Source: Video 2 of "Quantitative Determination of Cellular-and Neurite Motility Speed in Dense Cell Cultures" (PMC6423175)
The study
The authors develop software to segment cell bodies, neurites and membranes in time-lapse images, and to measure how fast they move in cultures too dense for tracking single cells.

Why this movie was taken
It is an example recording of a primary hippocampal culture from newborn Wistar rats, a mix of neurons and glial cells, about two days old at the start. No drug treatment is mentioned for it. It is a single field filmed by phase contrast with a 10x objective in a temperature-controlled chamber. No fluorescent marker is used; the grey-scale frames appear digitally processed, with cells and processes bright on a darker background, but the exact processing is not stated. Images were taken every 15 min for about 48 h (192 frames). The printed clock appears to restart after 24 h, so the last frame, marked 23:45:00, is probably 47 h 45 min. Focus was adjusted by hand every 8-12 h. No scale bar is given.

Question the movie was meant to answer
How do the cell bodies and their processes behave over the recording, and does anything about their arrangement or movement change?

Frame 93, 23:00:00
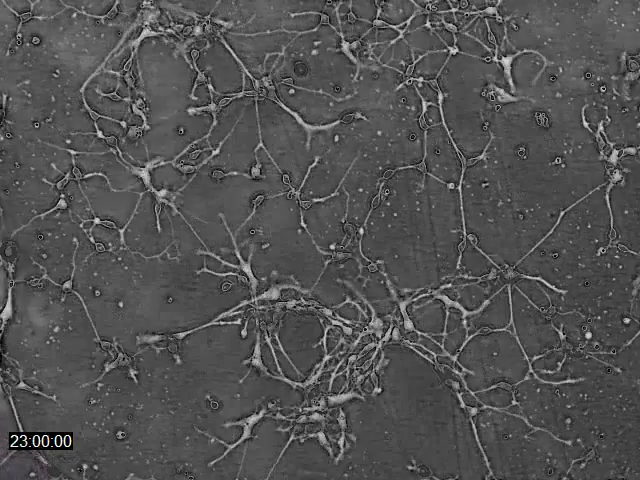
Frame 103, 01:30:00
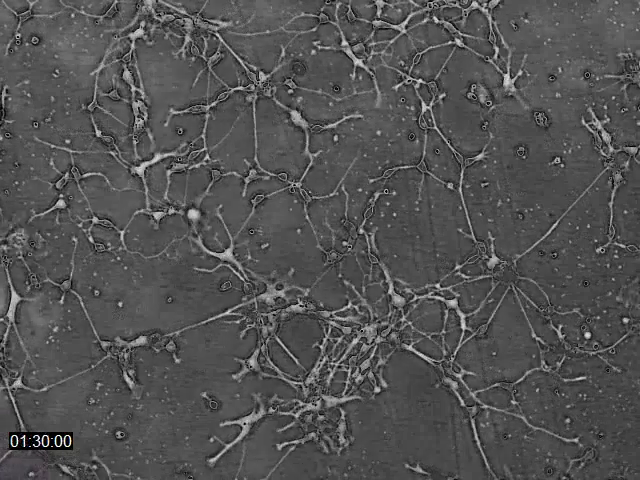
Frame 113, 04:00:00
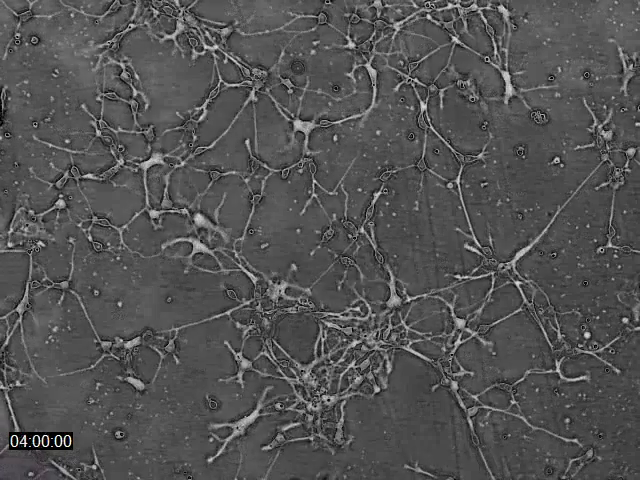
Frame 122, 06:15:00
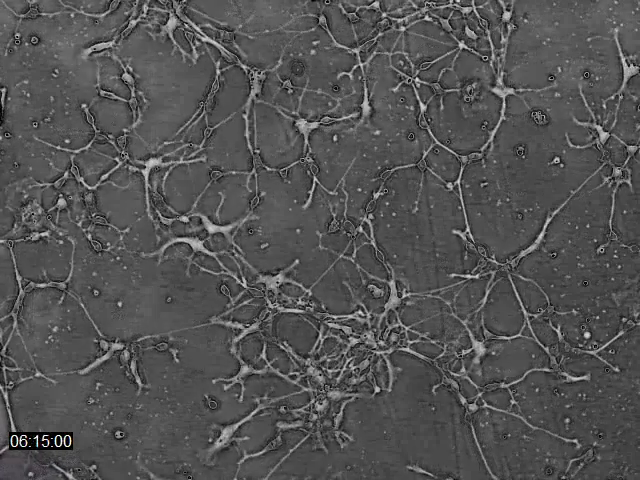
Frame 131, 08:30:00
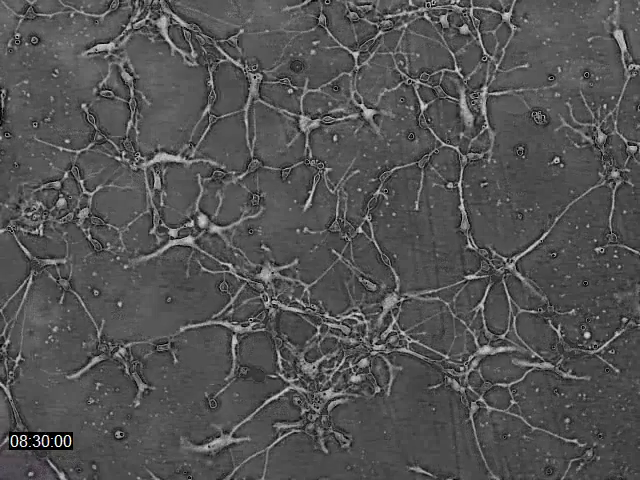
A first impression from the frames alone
A motile cell appears to become a neurite's new anchor. Seen: as the re-spread cell broadens and branches, a neurite that had ended on the plexus comes to end on this cell by about 06:00. Inference: the attachment was probably carried sideways by adhesion and traction. If real, motile glia could physically choose which cells early neurites connect to. Loss of the original neurite with growth of a new one is the alternative.

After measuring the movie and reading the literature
A moving cell may take over a neurite's anchorage
In one case in a young rat hippocampal culture, a thin nerve process shifted sideways as a spreading cell's arm reached it, kept its old attachment for about three to four more hours, then lost it while a short link to the spreading cell stayed; whether the cell pulled it is untested.

Main limits first. This is 1 of 1 neurite in one recording. The proposed cause, pulling by a motile glial cell, cannot be tested here, and two checks went against the finding: the end had not changed at 06:00, and the sideways step on contact is no larger than other steps this neurite makes.

Thin neurites in young hippocampal cultures hang like lines between cell bodies while larger cells crawl among them. Video 3, an enlargement of the same field, lets this one be followed frame by frame. It comes from a small soma. It was held by another motile cell, came free when that cell left (frames 107-108), and by 110-112 ended on a bead on strands to the plexus. The stated starting point is right but brief.

The re-spreading cell's arm arrives at frames 117-119. The neurite shifts toward it by 21.7 Video 3 pixels at a low point and 1.6 near the soma. Drift is negligible. Against the ten frames before, the move is large, but over frames 60-117 the same neurite made steps of similar size, including +14 px on release from the first cell. The size therefore does not show pulling. What remains is the timing, the graded shape, and that the neurite stays at the arm.

At 06:00 the neurite still crosses the arm to its old bead. A second arm then grows along it. The far segment stays above a control strip until frame 132 and is at control level by 133-134, about 09:00. The shaft is never lost in frames 108-123, so loss with regrowth is unlikely. A short link between soma and cell is seen in 14 of 15 sampled frames from 136 to 192 (unclear at 152), though it may include a side branch of the motile cell.

Seen: arrival, shift, double attachment, late loss, lasting link. Inferred: adhesion. Untested: traction, cell types, causation of the late loss.

The paper reports bulk movement and shows this place in Fig 7C without comment; Figs 2, 3, 6 and 8 and the supplement add nothing. The nearest opened paper, PMC5478281, already shows axon shafts adhering, zippering and being pulled by protrusions. What is left is a different partner and the order of events, seen once. Searches were limited to abstracts.

A decisive test would film labelled neurons and glia every minute, count contacts with and without shifts, and repeat with glial depletion or myosin inhibition.

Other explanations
(a) Neurite lost and regrown: AGAINST, continuous shaft at frames 108-123. 0.05.

(b) Pure crossing in projection: FOR, the neurite is seen beyond the arm to the old bead until about 128-132, and similar steps occur without M2. AGAINST, it stays bent at the arm and the link lasts to frame 192. 0.2 as the whole account; correct for 06:00 taken alone.

(c) Neurite straightens under its own tension, or is moved by its other attachments: FOR, kink at 110-117 straightens at 117-118, +14 px step on release from M1 and earlier large steps. AGAINST, timing at M2 contact and maintained position. 0.3, compatible with later adhesion.

(d) Final link is an M2 side branch touching the soma: FOR, branch at 126-132, unclear frame 152. AGAINST, a thin soma link coexists beside the branch. 0.3.

(e) Drift or processing artefact: AGAINST, drift small, debris fixed. <0.03.

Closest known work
Nearest, opened in passages: PMC5478281 (eLife 2017). Axon shafts in olfactory explant culture zipper and unzipper by adhesion against tension; lateral protrusions attach to nearby axons and pull on them; crossings are recognised by no change in axon direction. Same: shaft contact, shift, adhesion and tension. Left as new: the partner is a re-spreading cell's arm in hippocampal culture, and the order contact, double attachment for about 3-3.5 h, loss of the old end (n=1).

PMC5561127 (opened in passages): outside forces move zebrafish cell bodies away from anchored axon tips. Same: forces from other cells shape neurites. Differs: anchor fixed there.

PMC4699001 (abstract only): short report of axon zippering. PMC4024314 (abstract only): close astrocyte process-axon contacts; transfer of an end not described in the abstract. PMC6423175 (source, opened): event not described. Eight queries of titles and abstracts; absence is limited to these.

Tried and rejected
Gated tracker on the main movie locked on a debris peak; replaced by peak listing and Video 3 tracking, whose y=200 value at frame 122 jumps to M2's arm and is not used. The idea that the contact step was exceptional was tested over frames 60-121 and rejected. A second process near (218,205), of M1, that seems to end on M2 after frame 113 is not counted because M2 hides its lower part. How often such events occur, and how often contact produces no shift, was not measured.

